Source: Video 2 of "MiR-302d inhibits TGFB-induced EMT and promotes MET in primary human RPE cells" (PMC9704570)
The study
The authors culture hRPE cells from enucleated eyes of patients, expose them to TGFB1, a growth factor used to induce epithelial-mesenchymal transition, and transfect them with miR-302d before or after that exposure. They follow cell shape, marker proteins, migration and signalling.

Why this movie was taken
It belongs to the experiment in which TGFB1 comes first. Cells were incubated with TGFB1 for 4 days and then transfected. Left panel, "TGFB1 + NC": a negative-control miRNA mimic. Right panel, "TGFB1 + miR-302d": the miR-302d mimic. Phase-contrast live imaging with a 4x objective, no fluorescent marker; the grey levels are not a reporter. One image every 30 min; the printed clock (read as hours:minutes) runs from 0:00, about the start of transfection, to 67:30. The white scale bar in each panel is 1000 µm. The two panels are separate cultures.

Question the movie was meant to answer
Does the morphology of TGFB1-pretreated hRPE cells change over about three days after transfection, and does it differ between the control mimic and miR-302d?

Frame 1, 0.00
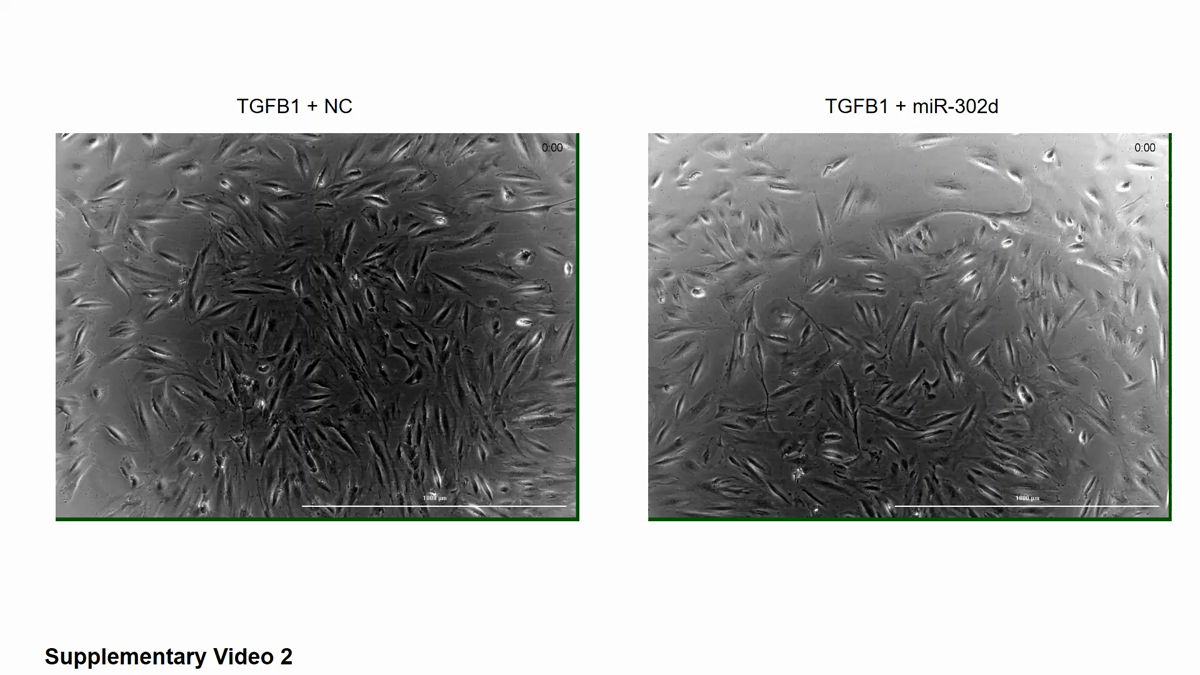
Retinal pigment epithelial cells in the eye normally form a non-dividing sheet of polygonal cells, joined by cadherin adhesions and tight junctions, that supports photoreceptors and seals the outer blood-retinal barrier. TGFB1 is known to dismantle this state: its receptors activate SMAD2/3 and other pathways, junctional genes fall, and actin, contractile and matrix genes rise, a shift linked to retinal scarring. The experiment asks whether cells already pushed that way can be redirected. A miR-302d mimic would load into Argonaute and repress many transcripts at once; the miR-302 family is reported elsewhere to target TGFBR2 [PMC12907026].

Both cultures start out mainly mesenchymal in shape. Most cells are separate, tapered spindles, roughly 100–200 µm long, with gaps between them and no cobblestone sheet; neighbours align into short streams where they are crowded. Because transfection has only just begun, this shape reflects the earlier treatment and culture, not the mimic, though no untreated culture is here to isolate TGFB1's share. A few rounded, phase-bright cells may be dividing, or loosening and dying.

The two cultures are not matched at the start. The control is slightly more crowded, and its cell bodies are more elongated, about 3.6 times as long as wide against 2.9 in the miR-302d culture, which has a sparse zone along one edge and a nest of short cells beside it. Later differences must be weighed against both.

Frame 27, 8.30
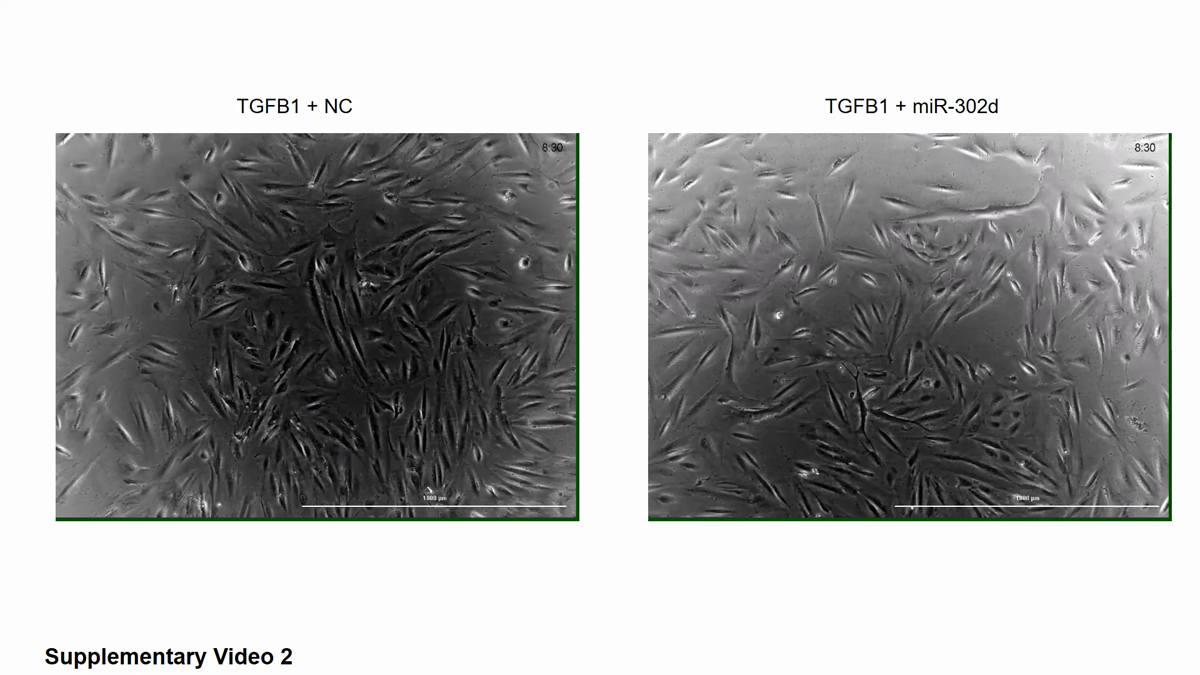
Both cultures are still behaving as mesenchymal cells. Over 8.5 hours the spindles lengthen and slide into alignment: median length-to-width of the cell bodies rises from about 3.6 to 4.0 in the control and from 2.9 to 3.4 with miR-302d. A loose column of control cells tightens into a parallel bundle by about 4:00, and the miR-302d cells form curved streams with cleared patches between them. Crowded fibroblast-like cells are known to align this way, through contact guidance and actomyosin traction along their long axis, and TGFB1 pretreatment probably favours it by raising contractile proteins and matrix. Rounded, phase-bright cells stay few in both.

Two small groups in the miR-302d culture depart from this pattern. The nest of short cells beside the sparse zone is drawn into an arc by about 6:00, and by 4:00 about five small, angular cells sit together in the bend of a lower stream. They appear too soon to credit easily to the mimic, which must escape endosomes and load into Argonaute while existing receptor, actin and matrix proteins turn over. They more likely reflect variation among primary cells, or recent division.

Neither culture shows a return to a cobblestone sheet, and at this stage that does not count against miR-302d.

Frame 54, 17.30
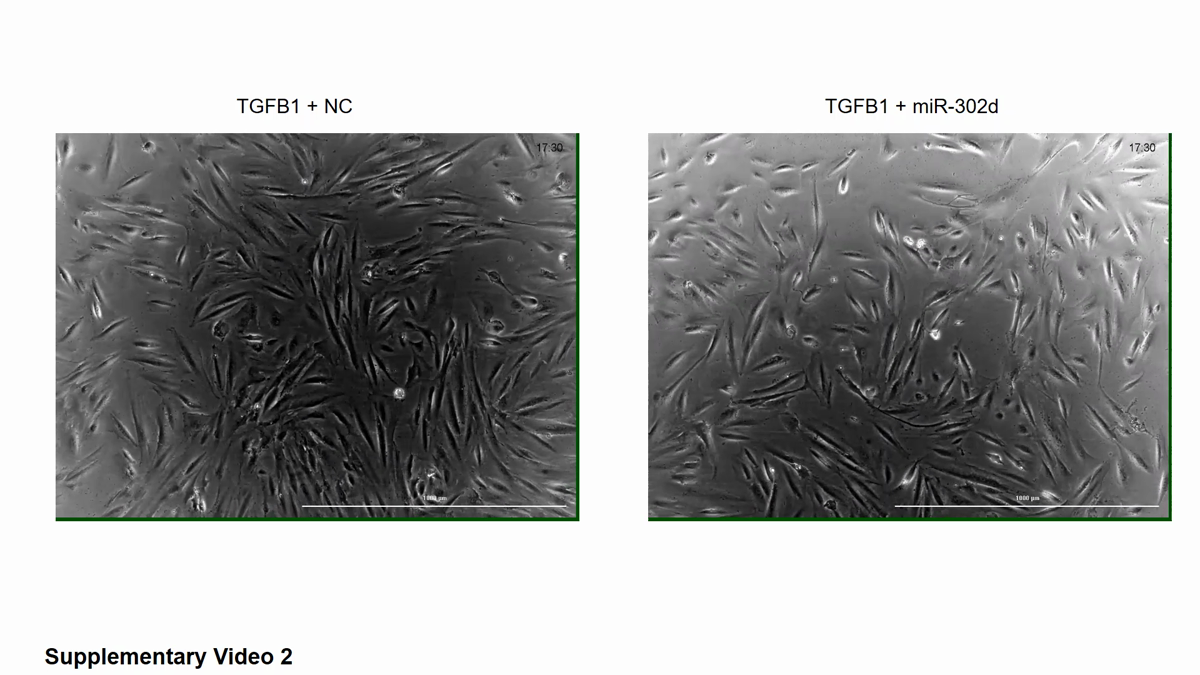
Both cultures remain mesenchymal, and their cells keep rearranging. In the control, the central bundle persists while neighbouring spindles gather into denser parallel streams that meet at angles. Such domains are typical of crowded elongated cells, which align locally through contact. In the miR-302d culture, alignment no longer rises. A long, branched cell low in the field draws in and stretches again into a curved strand by about 15:00, and the long arc beside the sparse zone, apparently one or two very long cells, flattens and forks at one end. These are single cells reshaping their processes, so they say little about cohesion of the culture.

The two groups of short cells persist. In the one beside the sparse zone, a bright round cell at 17:00 is a close pair at 17:30, which fits division.

Control cells also round up. One beside the bundle is round by about 11:30 and still round at 17:30, far longer than a normal mitosis, so it is probably arrested or dying. Another rounds at 13:00 and by 13:30 is two angular daughters joined by a thin bridge, so TGFB1-treated cells still divide.

No cobblestone patches form, so 17.5 hours shows no clear mimic-specific reversal.

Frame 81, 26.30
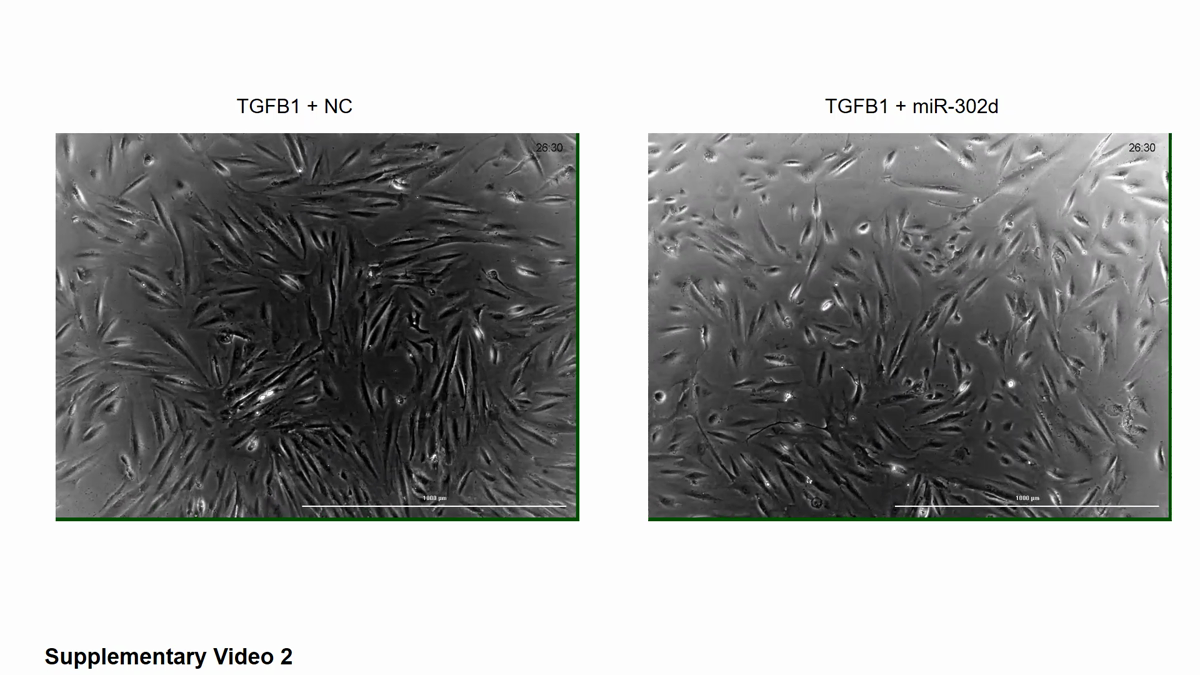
The two cultures begin to diverge: control cells keep their aligned, mesenchymal organisation, while miR-302d cells lose some of theirs. Between 17:30 and 26:30 median length-to-width of the cell bodies rises from about 3.9 to 4.1 in the control but falls from 3.5 to 3.2 with miR-302d. The miR-302d curved stream holds until about 20:30, then loosens and is largely broken up by 25:00. Shorter, more variably oriented cells spread into the cleared patch above it, and a few stretched cells trail thin, branched processes.

Weaker TGFB1 signalling, with less contractile tension and matrix, could produce this, and a day is a plausible delay for a mimic to lower protein levels. Lower density or transfection stress could also contribute.

Division supplies some of the short cells. In the group beside the sparse zone, rounded cells give pairs of small daughters at about 18:00, 20:30 and 23:30, and the group grows. Control cells divide too, at about 22:00 and again from 24:30 to 26:00, but their daughters stretch back into spindles, so division alone does not make compact cells.

The long-rounded control cell collapses at 19:30 into a small remnant that stays in place, so it died. No cobblestone sheet forms, so shortening is not yet epithelial recovery.

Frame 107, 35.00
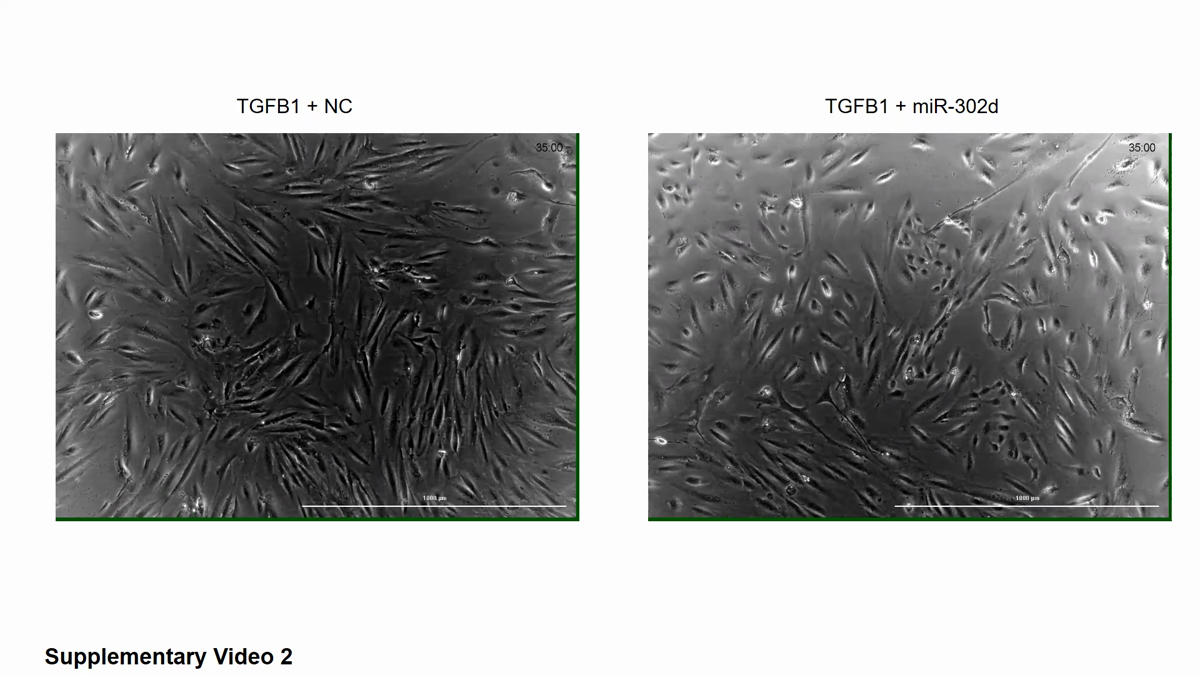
The miR-302d culture is becoming mixed: some cells take a compact shape while others stay mesenchymal. Median length-to-width of its cell bodies is down to about 2.7, against 4.0 in the control. The group of short cells beside the sparse zone persists as a distinct island. A lower island of small, angular cells becomes dense by about 33:30, at the place where a few small cells have been present since the first hours, so both islands grow from earlier groups. Stretched spindles still form a diagonal stream and a crowded lower stream, so the loss of alignment is patchy.

Division is now commoner in this culture: by the same criteria, five rounded cells split between 26:30 and 35:00, against one in the control. A large, flat cell beside the lower island also retracts at 30:30, rounds, and splits at 32:30, but its daughters are spindles. The miR-302 family is known to ease G1–S entry and to promote mesenchymal-to-epithelial transition during reprogramming, partly through TGFBR2 and RHOC [PMC12907026]; in the ARPE-19 line, miR-302d-3p represses p21 and raises proliferation [PMC5906557].

Control spindles remain in tight streams without comparable islands. The compact cells may be touching through thin, flat margins, but no junctions are resolved, so epithelial recovery remains unproven.

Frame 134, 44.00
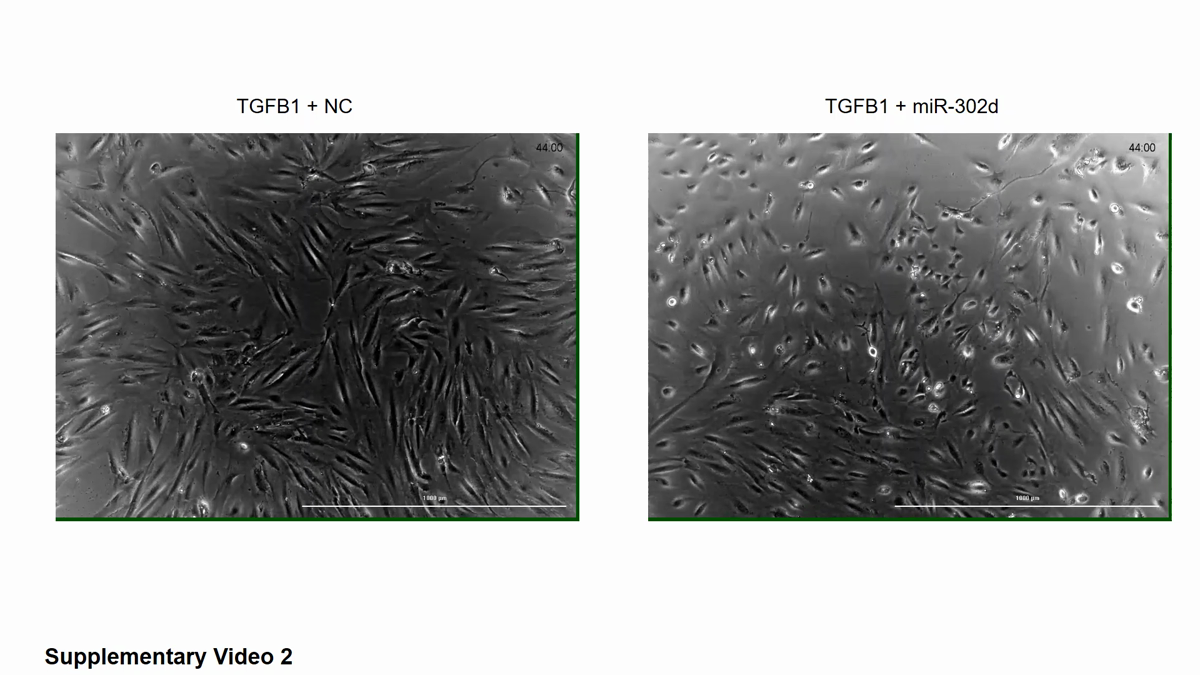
The miR-302d culture loses more of its mesenchymal order, while control spindles keep sliding within dense streams that still meet at angles. Median length-to-width of the miR-302d cell bodies falls from about 2.7 to 2.4 and local alignment drops, while the control stays near 3.8–4.0 with alignment unchanged. The diagonal stream between the two compact islands thins from about 38:00 and is largely broken into short, variably oriented cells by 42:30. The lower stream stays the most aligned and elongated, so the response is uneven.

The islands spread as their cells divide. Two cells in the lower island split at about 40:00–41:30 as it opens into a ring around a flat centre, and two in the upper island split at about 42:30–43:30 as its small cells move apart. Seven divisions are scored in this culture over the interval, against two in the control. The cells separate rather than pack together, so these are not yet tight, joined patches.

More rounded, phase-bright cells appear around the former stream by 42:30–44:00, some probably dividing. One elongated cell draws its body into a bright bead while keeping long thin processes, as cells do when they retract before mitosis or while detaching. Reduced TGFB1-driven adhesion and contractility, probably through TGFBR2 and RHOC, could explain the disorder; eased cell-cycle entry or mimic stress could add to it.

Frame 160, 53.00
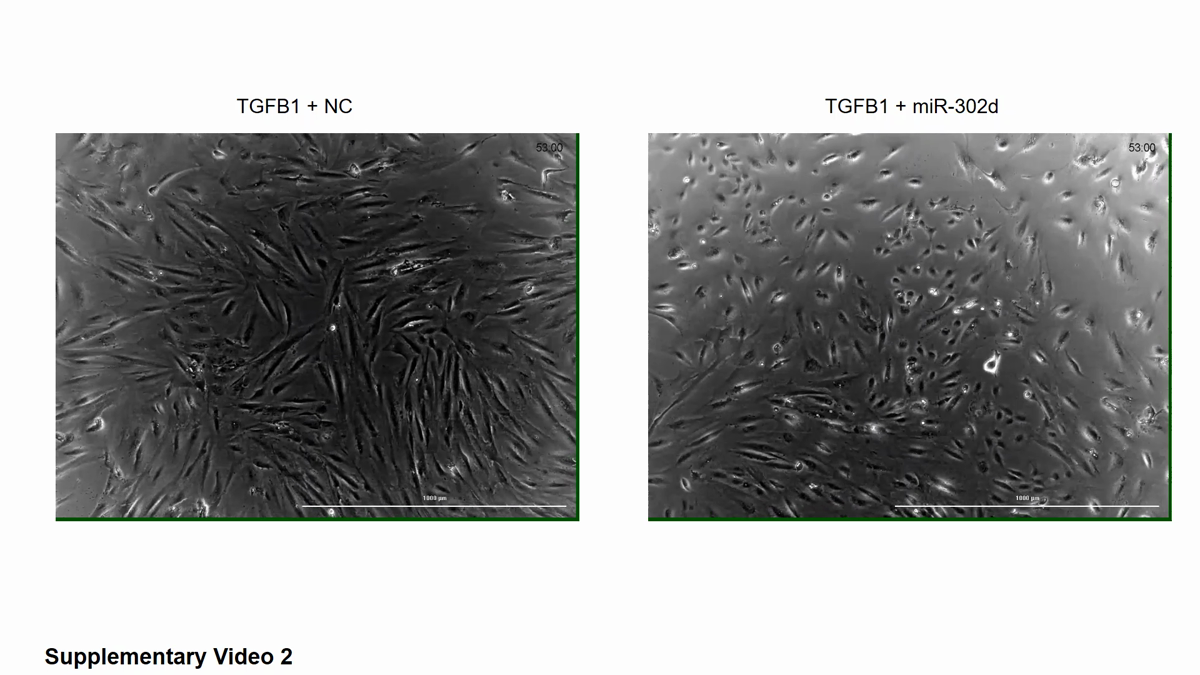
The compact-cell state now spreads in the miR-302d culture, while control cells stay mesenchymal. The two islands become linked by a broad zone of short cells filling most of the middle by 53:00. The control holds a length-to-width near 3.8 with steady alignment, whereas miR-302d cell bodies are at about 2.3 and their alignment falls further. The lower miR-302d stream is still the most elongated part, but it is shortening too, from about 3.9 to 3.2, so the change is not confined to the islands.

The compact cells are fairly evenly spaced. They could be flat neighbours whose thin margins touch unseen at 4x, or simply small separate cells; epithelial junctions remain unproven.

The beaded cell stays bright until about 47:00, then appears to flatten back into a long, curved spindle by 49:00 with no clear daughters, so some cells round transiently and re-spread. A long thin process beside the sparse zone breaks up at about 52:00, probably by retraction. A broad, flat cell at 51:30 pulls into a bright body by 52:30 and a teardrop by 53:00, so adhesion changes within an hour in single cells; mitotic rounding or detachment would both fit.

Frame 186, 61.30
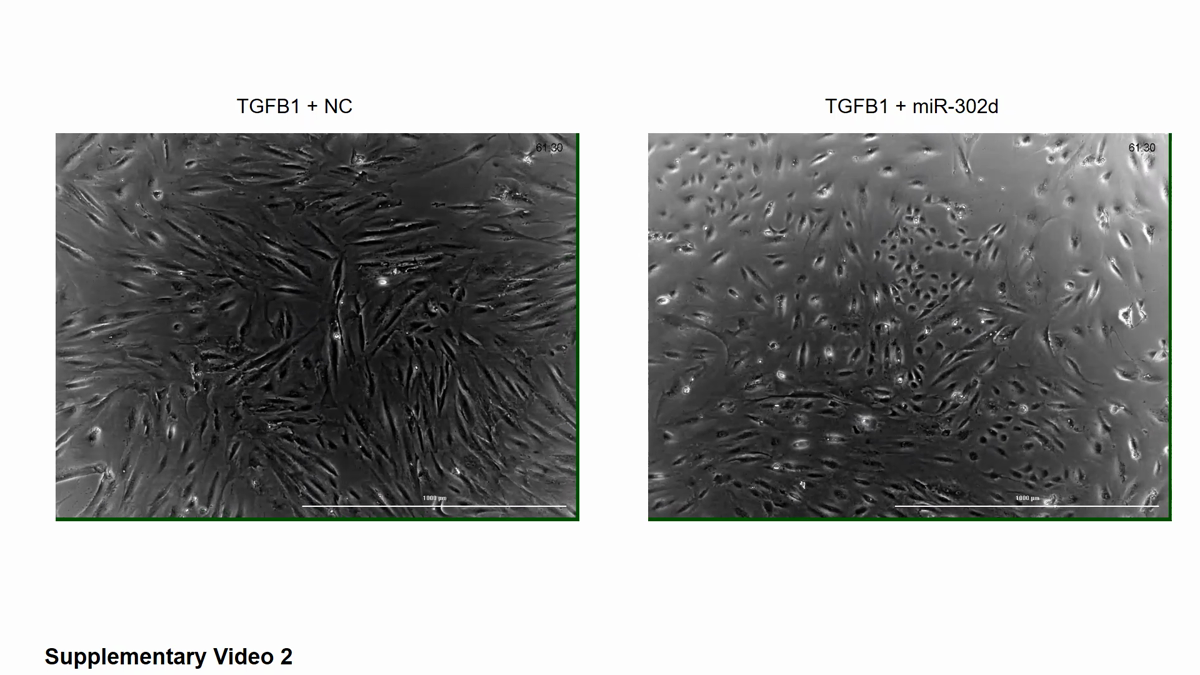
The miR-302d culture keeps gaining compact cells, largely by division, while some cells between the islands realign. The teardrop cell is round by 54:00, splits at 55:00 and leaves two separate daughters that re-spread by about 56:00, so its retraction was mitotic. Beside the upper island about five cells round up between 53:30 and 54:30, and each becomes a pair of small cells by about 55:30. This burst accounts for much of the denser upper island at 56:00. A third patch of compact cells, at the far upper edge opposite the sparse corner, also fills in from about 56:00. Near-synchronous division of neighbours could mean related cells, or a shared release into the cycle; in ARPE-19 cells miR-302d-3p speeds cell-cycle progression by repressing p21 [PMC5906557].

Elongated cells form a diagonal stream below the upper island by 58:30–60:00, so alignment can return locally. It does not reverse the wider trend: bodies less than twice as long as wide go from about 37% to 41% of the culture, and the lower stream shortens further.

Control spindles reorient and the tight stream right of the central bundle loosens, yet they stay long, near 3.7, and form no comparable island. Rearrangement alone thus need not produce compact cells, but junctions remain unresolved.

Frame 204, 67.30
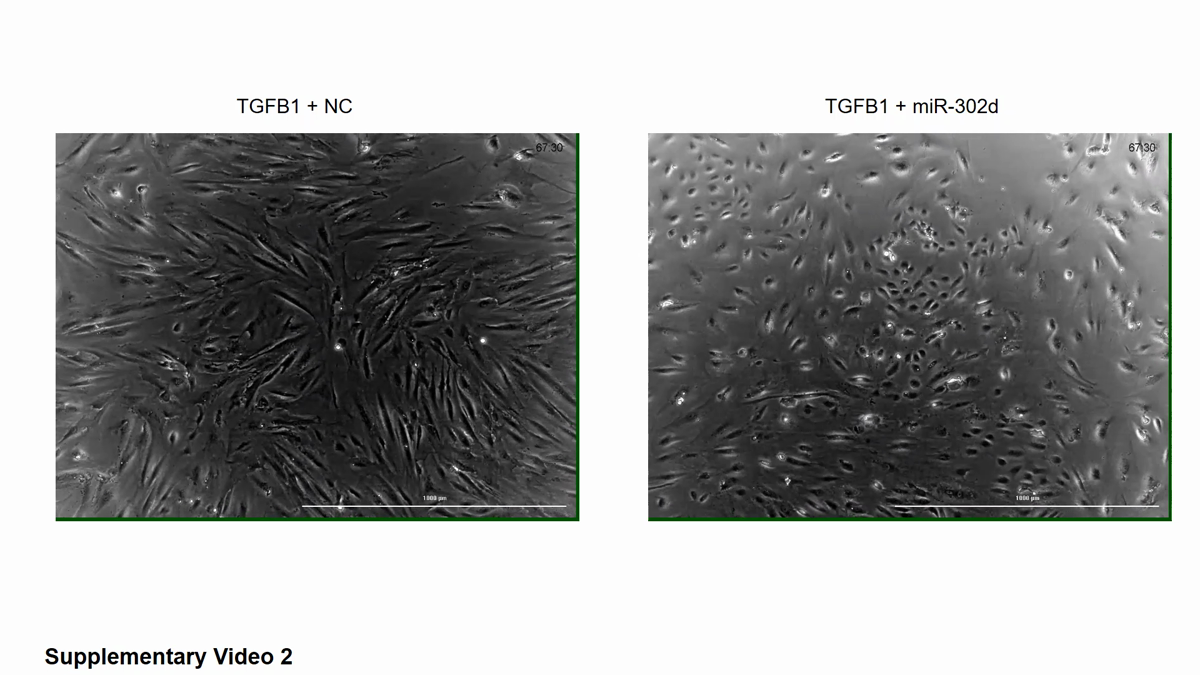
The miR-302d culture ends further from its mesenchymal arrangement, but without a recovered epithelial sheet. The diagonal stream below the upper island breaks up between about 63:30 and 67:30, and short, separate cells replace it. The lower stream also gives way in part to compact, spaced cells, leaving a few long spindles. By the end nearly half of the miR-302d cell bodies are less than twice as long as wide, against about a sixth in the control.

Division continues beside the upper island: three neighbouring cells round in turn at 65:30, 66:00 and 66:30, and each is a pair half an hour later. Another cell in the island stays round from about 63:30 to 67:30, too long for a normal mitosis, so it is probably arrested or dying. Division and some loss therefore run together, though the control also holds rounded cells.

Control spindles fan out of the central bundle and join neighbouring streams. Their bodies are somewhat shorter than at their first-day peak, about 3.4 times as long as wide against 4.5, but they remain locally aligned.

Over three days, control cells stay spindle-shaped while many miR-302d cells become compact, probably through weaker TGFB1 signalling and contractility together with renewed division. Unequal starting shape and density, and single fields, limit that inference; junctions would need marker staining.

